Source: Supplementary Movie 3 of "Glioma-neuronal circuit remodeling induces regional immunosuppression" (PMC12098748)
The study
The authors ask how glioblastoma cells, neurons and immune cells affect one another, and what part is played by thrombospondin-1 (TSP1, gene Thbs1), a secreted synapse-promoting factor. They use SB28 mouse glioma cells with TSP1 intact (WT) or knocked out by CRISPR-Cas9 (KO).

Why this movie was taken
It is one of three live calcium recordings: neurons alone, neurons with SB28-TSP1-WT cells, and neurons with SB28-TSP1-KO cells (this one). Cortical neurons from P2.5 mouse pups carry the calcium sensor GCaMP7f under the synapsin-1 promoter (green, brighter when calcium rises). Glioma cells were added five days after viral transduction and co-cultured for 24 h. SB28 cells are themselves GFP-positive, so they may also appear green; the authors recognised them by morphology, and nothing is labelled in the frames. Single panel, widefield epifluorescence, 10x objective stated, one frame per second for 5 min (301 frames). No clock or scale bar.

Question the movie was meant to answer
What spontaneous calcium activity, if any, do neurons show when cultured with TSP1-knockout glioma cells, in which cells, and when?

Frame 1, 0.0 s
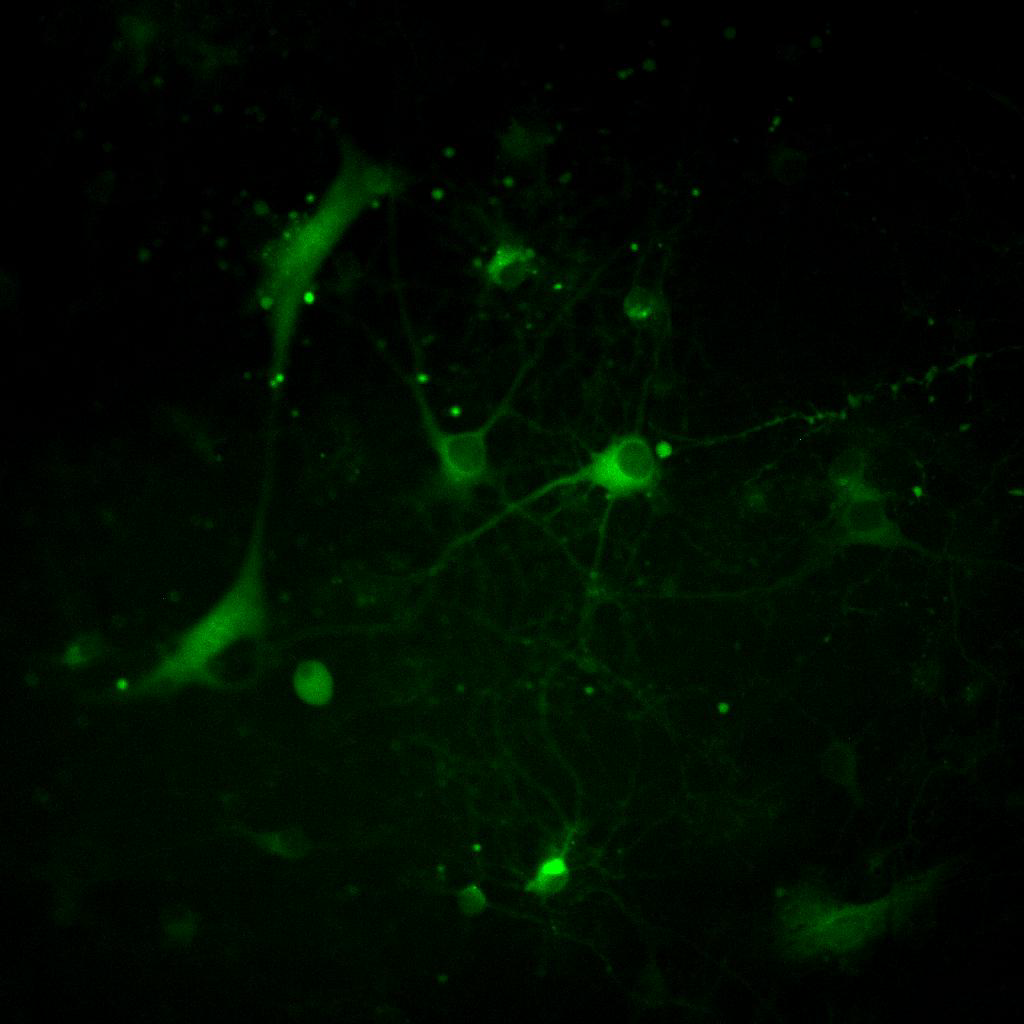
This co-culture pairs cortical neurons, which fire and signal through synapses, with glioma cells that cannot make TSP1, a secreted factor known from other work to promote synapse formation [PMC10191851]. When a neuron fires, voltage-gated channels let calcium in, and synaptic input can add more through NMDA receptors; GCaMP7f brightens within a fraction of a second and dims as pumps and exchangers clear the calcium. At one frame per second, bursts should appear as brief flashes, while single spikes may be missed. The recording asks whether these neurons still fire spontaneously, and whether they do so together, beside tumour cells lacking TSP1.

The likely neurons are the central cells with branching dendrites and a dark nucleus, as expected for a sensor largely kept out of it, plus a small, bright-capped cell below and dimmer somata to the side. The large spindle cells, one sending a long process toward the other, are probably SB28, whose own GFP would glow regardless of calcium; similar cells appear in the study's co-culture with TSP1-intact glioma but not in its neuron-only culture. The broad, flat cell near the culture edge fits neither type clearly.

The neurites are mostly faint, with no network-wide flash evident, which fits a resting culture. Differences in brightness between somata may reflect sensor expression as much as calcium, so only changes over time can reveal activity.

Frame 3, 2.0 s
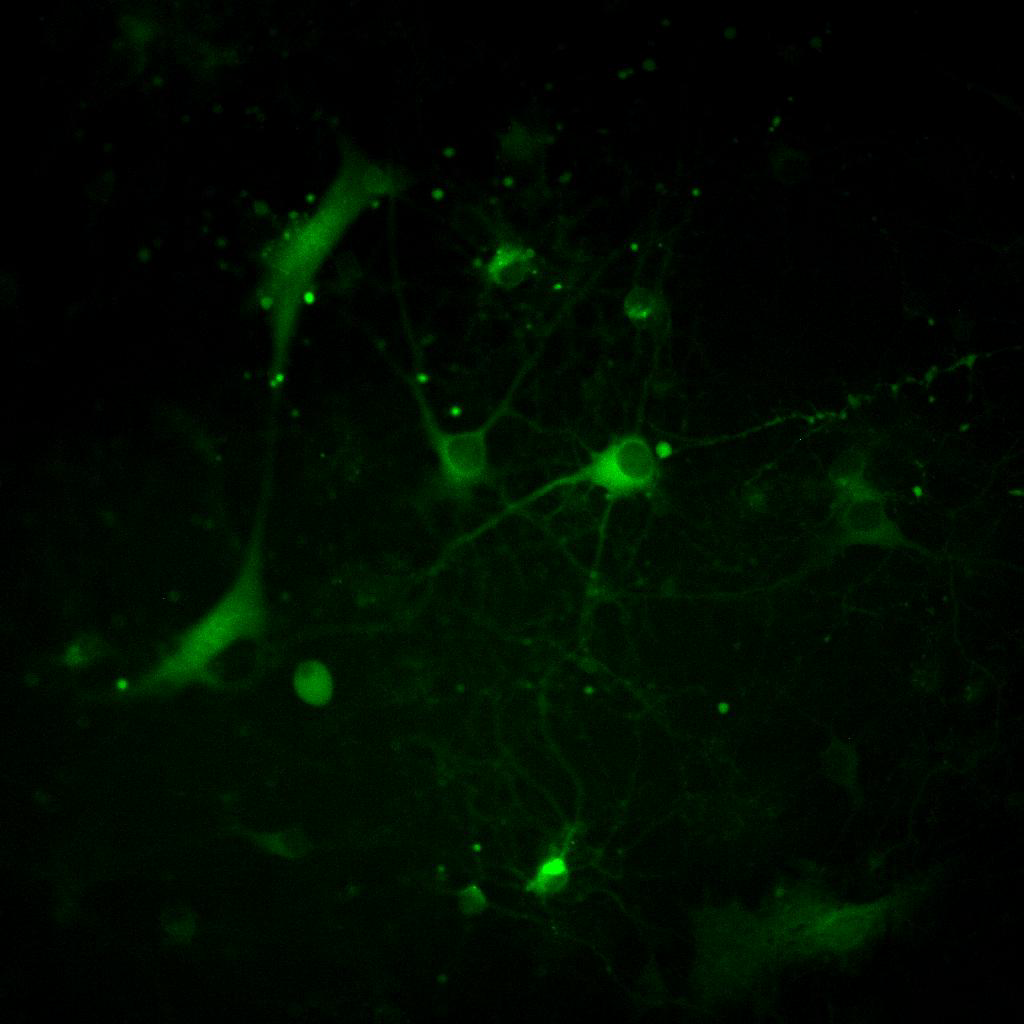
A calcium rise is probably spreading through the broad, flat cell near the bottom-right edge of the culture, while the prominent neurons stay quiet. Its signal advances over two seconds from the part already bright into a wide, previously dark area on the side facing the bright-capped neuron, as the far tip fades. Stable GFP could not light up this way, and a cell does not crawl that far in two seconds, so this cell probably contains GCaMP.

The gradual sweep resembles waves known from astrocytes and other non-excitable cells, in which IP3 receptors release calcium from the ER and that calcium triggers neighbouring receptors. The flat shape would suit an astrocyte with leaky synapsin-driven expression. The study's neuron-only culture contains a similar flat, slowly flashing cell, so cells of this kind need no tumour, though this one's identity is unproven.

The central neurons and their dendrites hold steady, so no burst or shared network event accompanies the wave.

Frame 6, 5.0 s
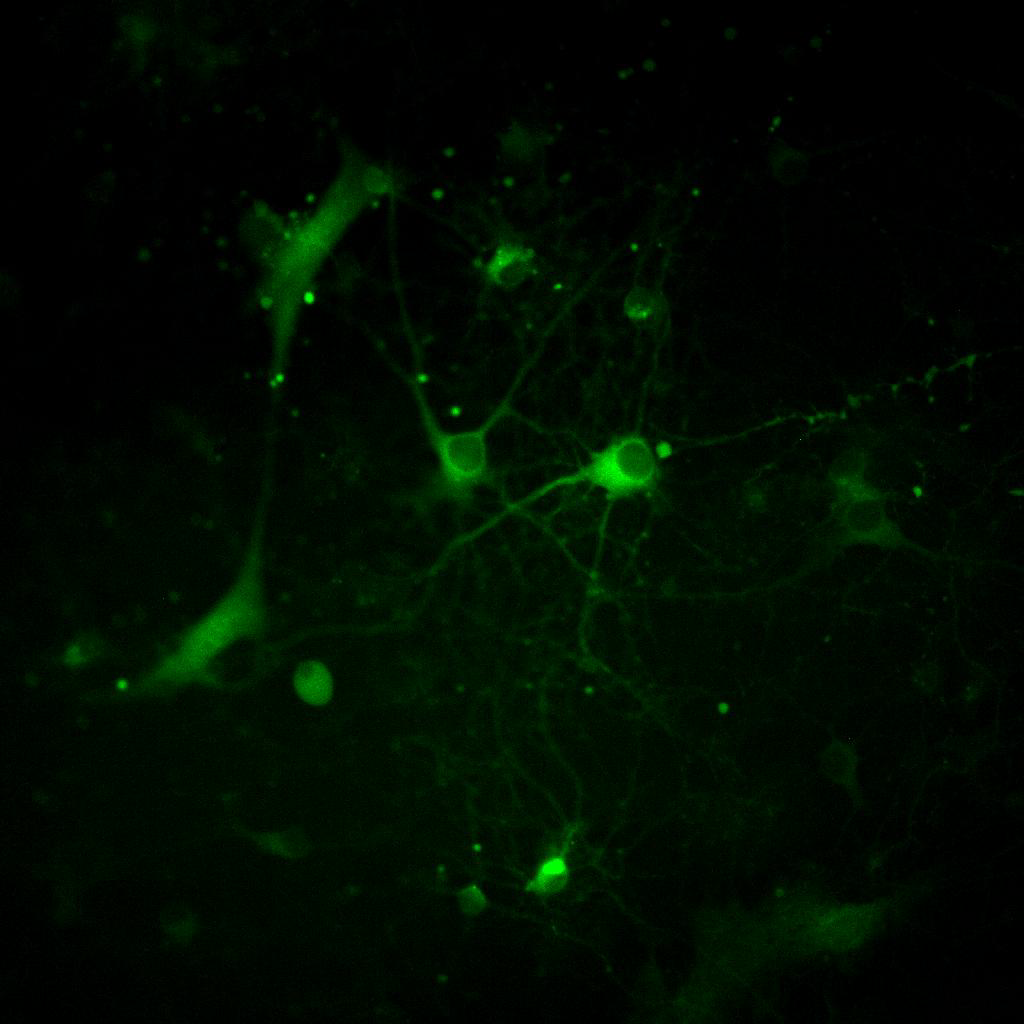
The neurons fire a shared burst: between 2 and 3 s calcium jumps in both central neurons, their dendrites and a mesh of fine neurites, and dimmer somata across the culture appear in the same frame. One second per frame cannot show which cell led. Such near-simultaneous firing probably reflects recurrent glutamatergic excitation; in cultured cortex AMPA receptors recruit network bursts and NMDA receptors sustain them [PMC6742722]. The neurons therefore appear functionally connected without tumour TSP1, although neurons or glia could supply their own.

The signal fades by 4 to 5 s in the fine neurites, as expected from their high surface-to-volume ratio. The left central soma is still at its peak at 4 s, so it probably kept firing longer, and both central somata stay above their starting level at 5 s.

The spindle cells hold nearly steady, supporting constant tumour GFP; the strong flash against the upper one comes from a dim cell on its flank and a process crossing it, probably neuronal. A rounded cell at that spindle's end rises more weakly. The flat cell's slower wave moves on toward the culture edge while its first bright region dims, so it began before the burst.

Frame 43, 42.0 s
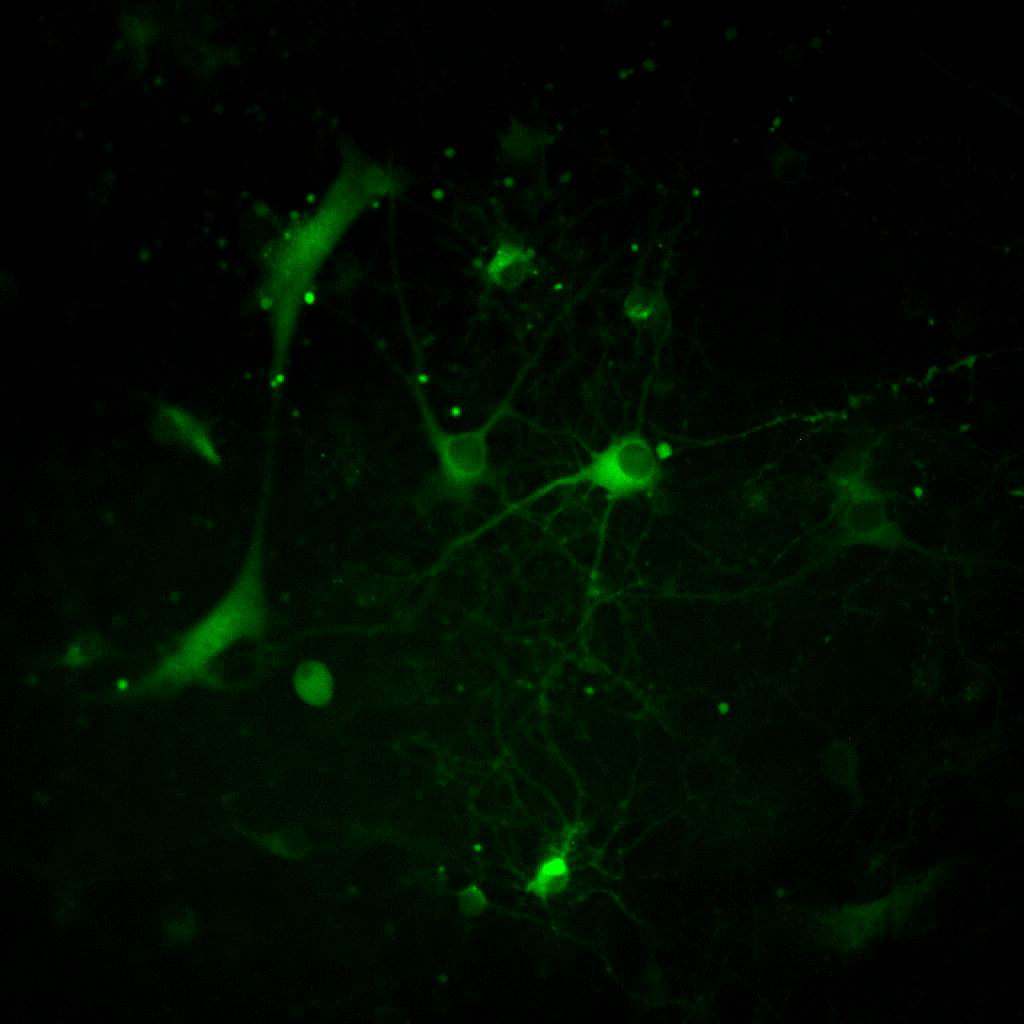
The neurons return to rest after the burst as a network, but a few stay active on their own. By 11 s the cells beside the upper spindle have faded. The bright-capped neuron then brightens repeatedly from about 21 s. At 39 s it flashes together with the right central neuron, whose soma rises about 11% along with its dendrites, while the left central soma barely changes. These two neurons may share input or a connection that does not recruit the rest. By 42 s the neurites around the bright-capped neuron stand out again.

A small elongated cell beside the long spindle process, barely visible before, lights up between 32 and 33 s and is still bright at 42 s. It does not move, so calcium rose in place. The rise takes about a second and then dips and climbs from second to second before levelling, which suits a train of spikes, although ER release is not excluded.

The flat cell goes dark by 11 s. A new rise starts at its outer tip at about 37 s and moves inward, filling part of the cell by 42 s. This repeat would fit stores refilled by SERCA pumps and released again, probably through IP3 receptors.

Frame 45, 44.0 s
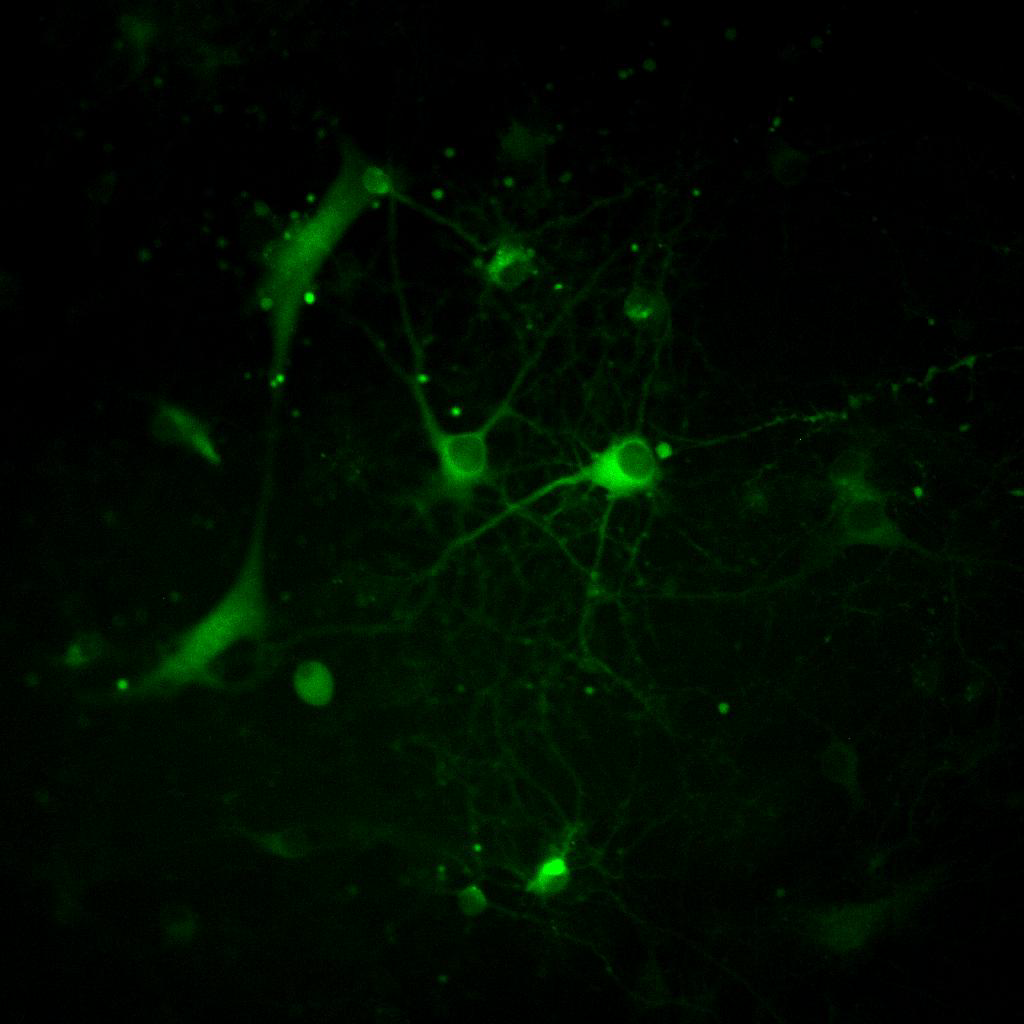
The neurons fire a second shared burst, about 40 s after the first one noted. Calcium jumps between 42 and 43 s in both central somata, their dendrites and the fine neurites around them, then falls by 44 s, quickest in the fine branches. The rounded cell at the end of the upper spindle roughly doubles its signal, far more than in the first burst, and a long process runs from it past the neighbouring soma, which rises by less than a tenth. The dim cell on the spindle's flank, which flashed strongly in the first burst, now barely responds. Different neurons therefore carry each burst.

Excitation probably built up over at least a second. At 42 s calcium was already slightly raised in the bright-capped neuron and its neurites, in the flanking cell, in the neighbouring soma and in the right central soma, before the left central soma and rounded cell fired at 43 s. The neurites around the bright-capped neuron then fade as the central cells peak. Several places rose early, so no single starting cell can be named.

The spindle cells hold steady and the small elongated cell stays bright. The flat cell's signal shifts inward from its fading tip and begins to dim by 44 s, so none follows the neurons' timing.

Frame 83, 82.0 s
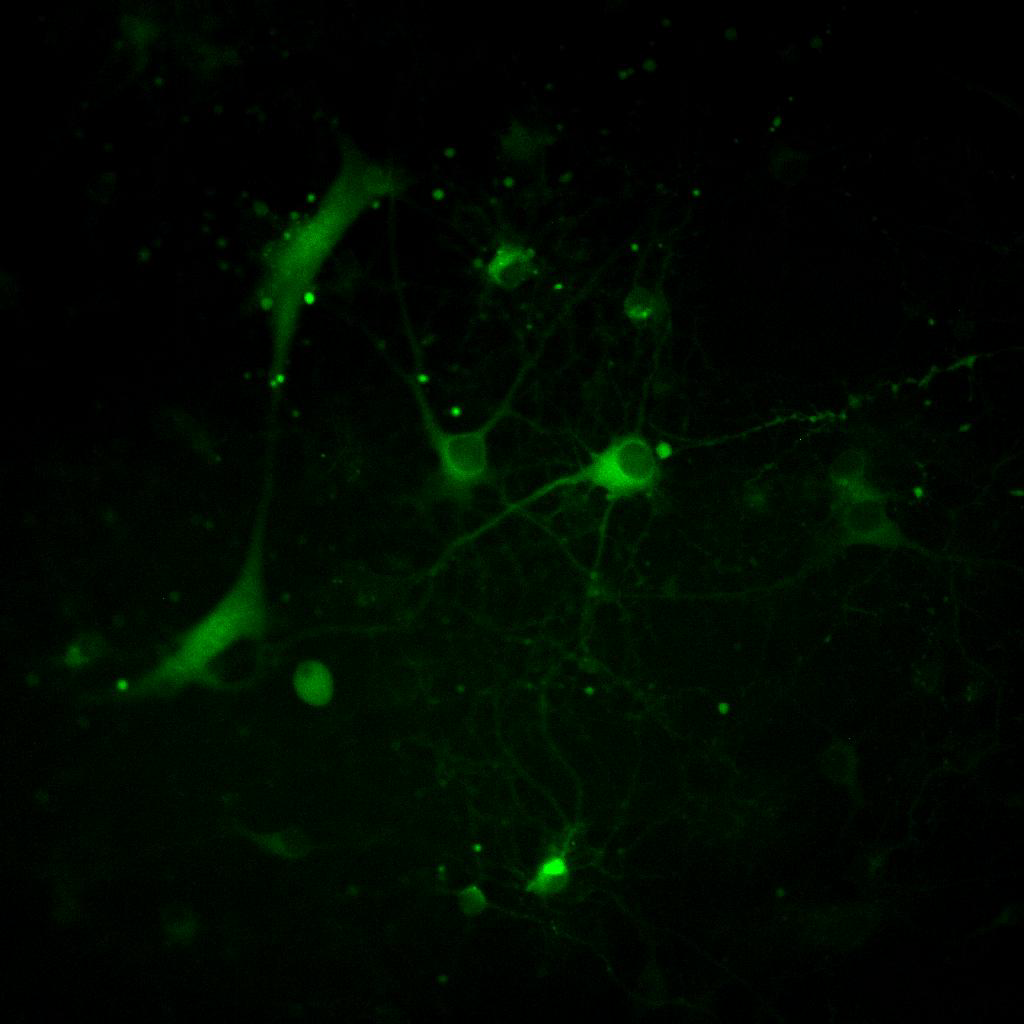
The network returns to rest after its second burst, while a slow calcium wave probably passes through flat, glia-like cells. By 50 s a faint glow appears beside the bright-capped neuron. By 53 s it fills a broad area two to three soma widths away; the flat cell near the culture edge then lights from its inner part at about 55 s to its tip by 60 s. By 63 s the first region is nearly dark, and by 69 s so is the edge cell.

This order shows a wave travelling outward, at roughly 8 µm per second if a soma is about 15 µm, close to waves in cultured astrocytes [PMC5640625]. If more than one cell is involved, IP3 passing through gap junctions or released ATP could link them. The neurons' burst might have triggered it, but this cell's first wave preceded a burst, so independent release is equally plausible.

The small elongated cell dims by 50 s, ending about 15 s of raised calcium. The left central soma settles and the rounded cell dims, but the right central neuron flashes weakly at 49 and 72 s, each time with the bright-capped neuron. These repeat the pairing seen at 39 s, and neither spreads into a third shared burst.

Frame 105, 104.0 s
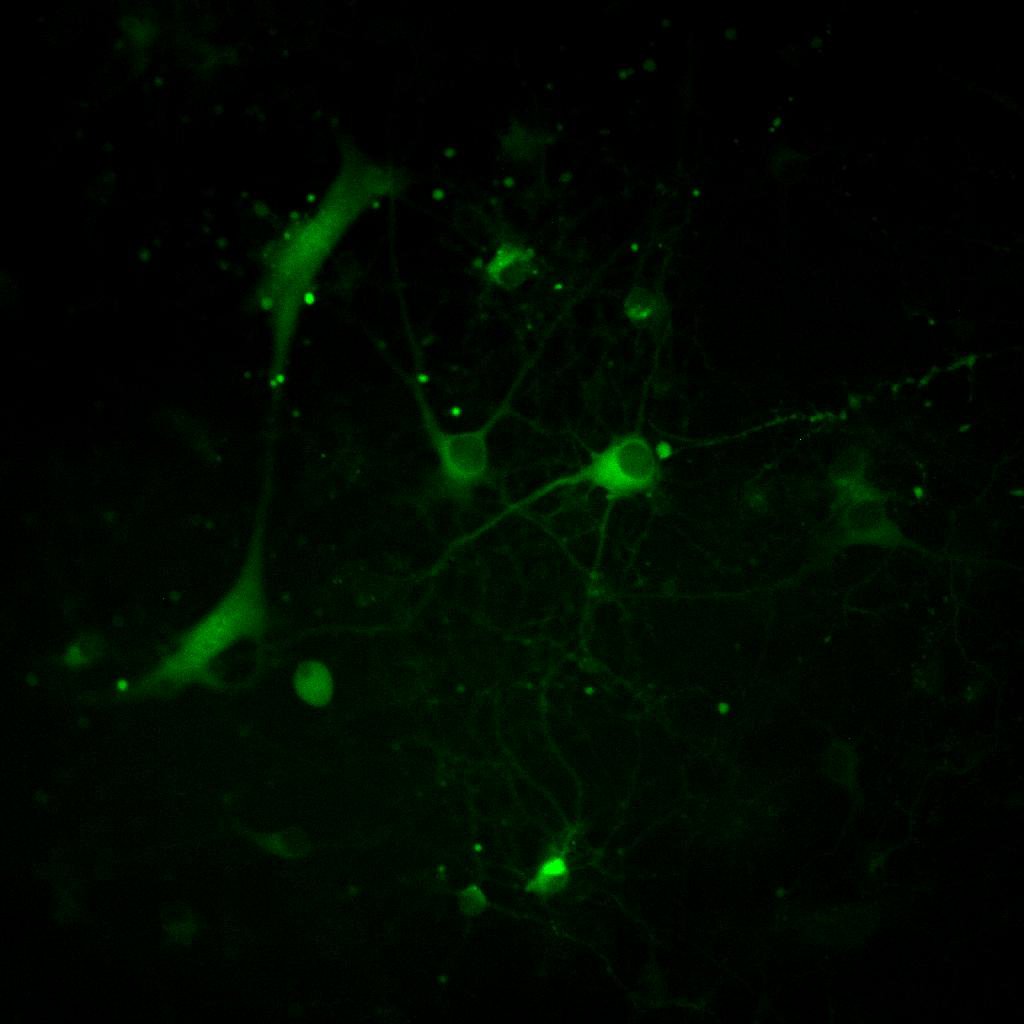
The neurons stay without a shared burst, but a small subset keeps firing. At 86 s the right central neuron, its dendrites and the bright-capped neuron flash together, and the upper of the paired somata beyond the right neuron joins, while the left central soma stays flat. The right soma rises by only about 7% and falls halfway within a second, as expected of few spikes. At 89 s the bright-capped neuron and the neurites reaching up from it flash without the right soma, and the small elongated cell brightens briefly. Weaker rises follow in the bright-capped neuron at 93 and 102 s and in the right soma at 96 s.

This is the pairing already seen at 39, 49 and 72 s, so these two neurons are probably linked or share an input. Their activity does not ignite the rest, perhaps because too few cells fire together. At 104 s the neurites around the bright-capped neuron are back near rest.

No full shared burst is seen near 83 s, where a 40 s rhythm would have placed one. The first interval therefore probably does not reflect a strict clock; in other cultures, burst timing varies with recovery from synaptic depression and chance firing. The flat cell stays dark, and the spindle cells hold steady, as expected of constant tumour GFP.

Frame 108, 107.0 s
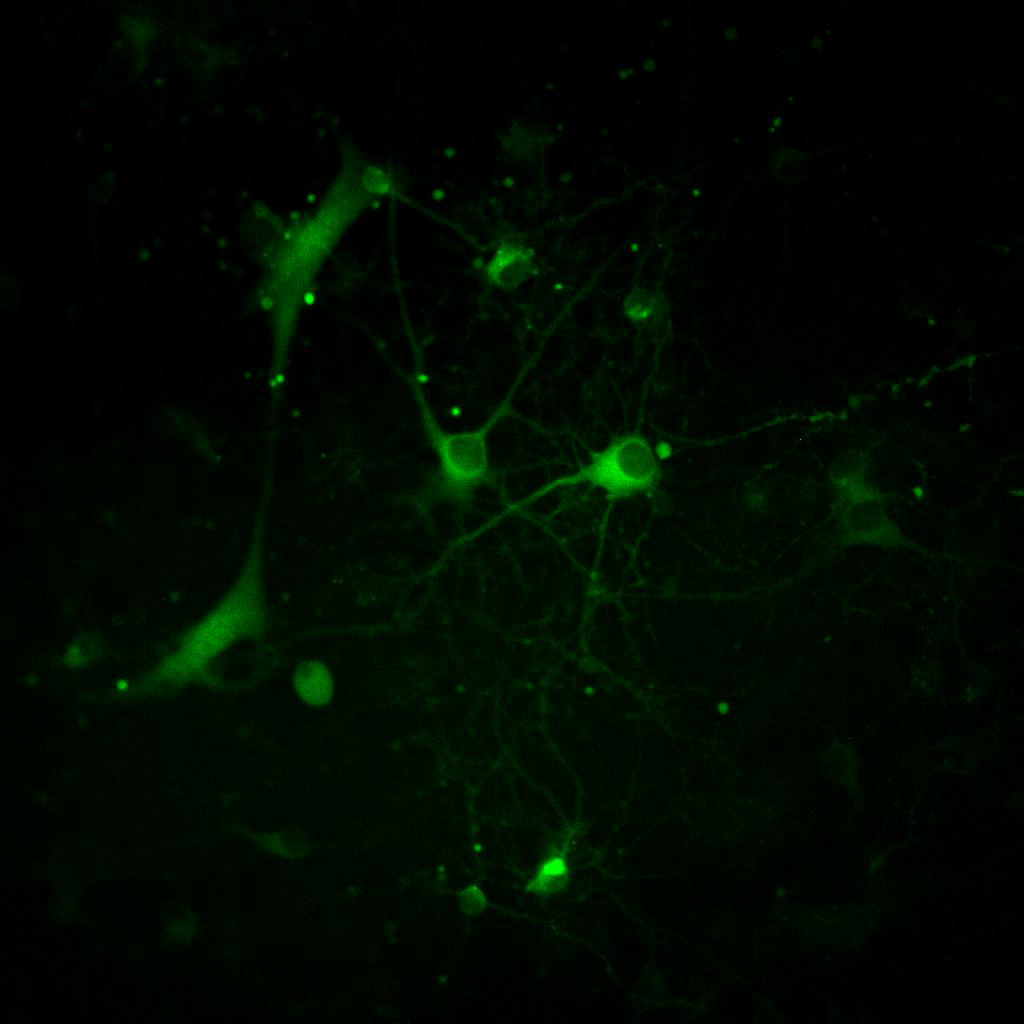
The neurons fire a third shared burst. Between 104 and 105 s, calcium jumps together in both central somata, their dendrites and a dense mesh of neurites. The rounded cell at the end of the upper spindle and its long process join again, and the dim cell on that spindle's other flank, nearly silent last time, flashes strongly with a process crossing the spindle. The neighbouring soma gives its largest rise so far, about 40%. The small elongated cell roughly doubles its signal, so it is coupled to the network and more likely a neuron than a glial cell. The branches around the bright-capped neuron had flashed at 102 s and gone quiet before brightening with the centre, which gives little support for that neuron as the starting point.

The intervals, about 40 then 62 s, fit irregular network bursting, probably ignited by chance firing once synapses have recovered. At 106 s calcium is falling in the mesh and the right central soma but still at its peak in the left soma and rounded cell, so these probably fired for longer. By 107 s the fine mesh has mostly dimmed, while the rounded cell stays above rest. The spindle cells' own signal barely changes, so they show no detectable response to the burst, though bright GFP could hide a small one.

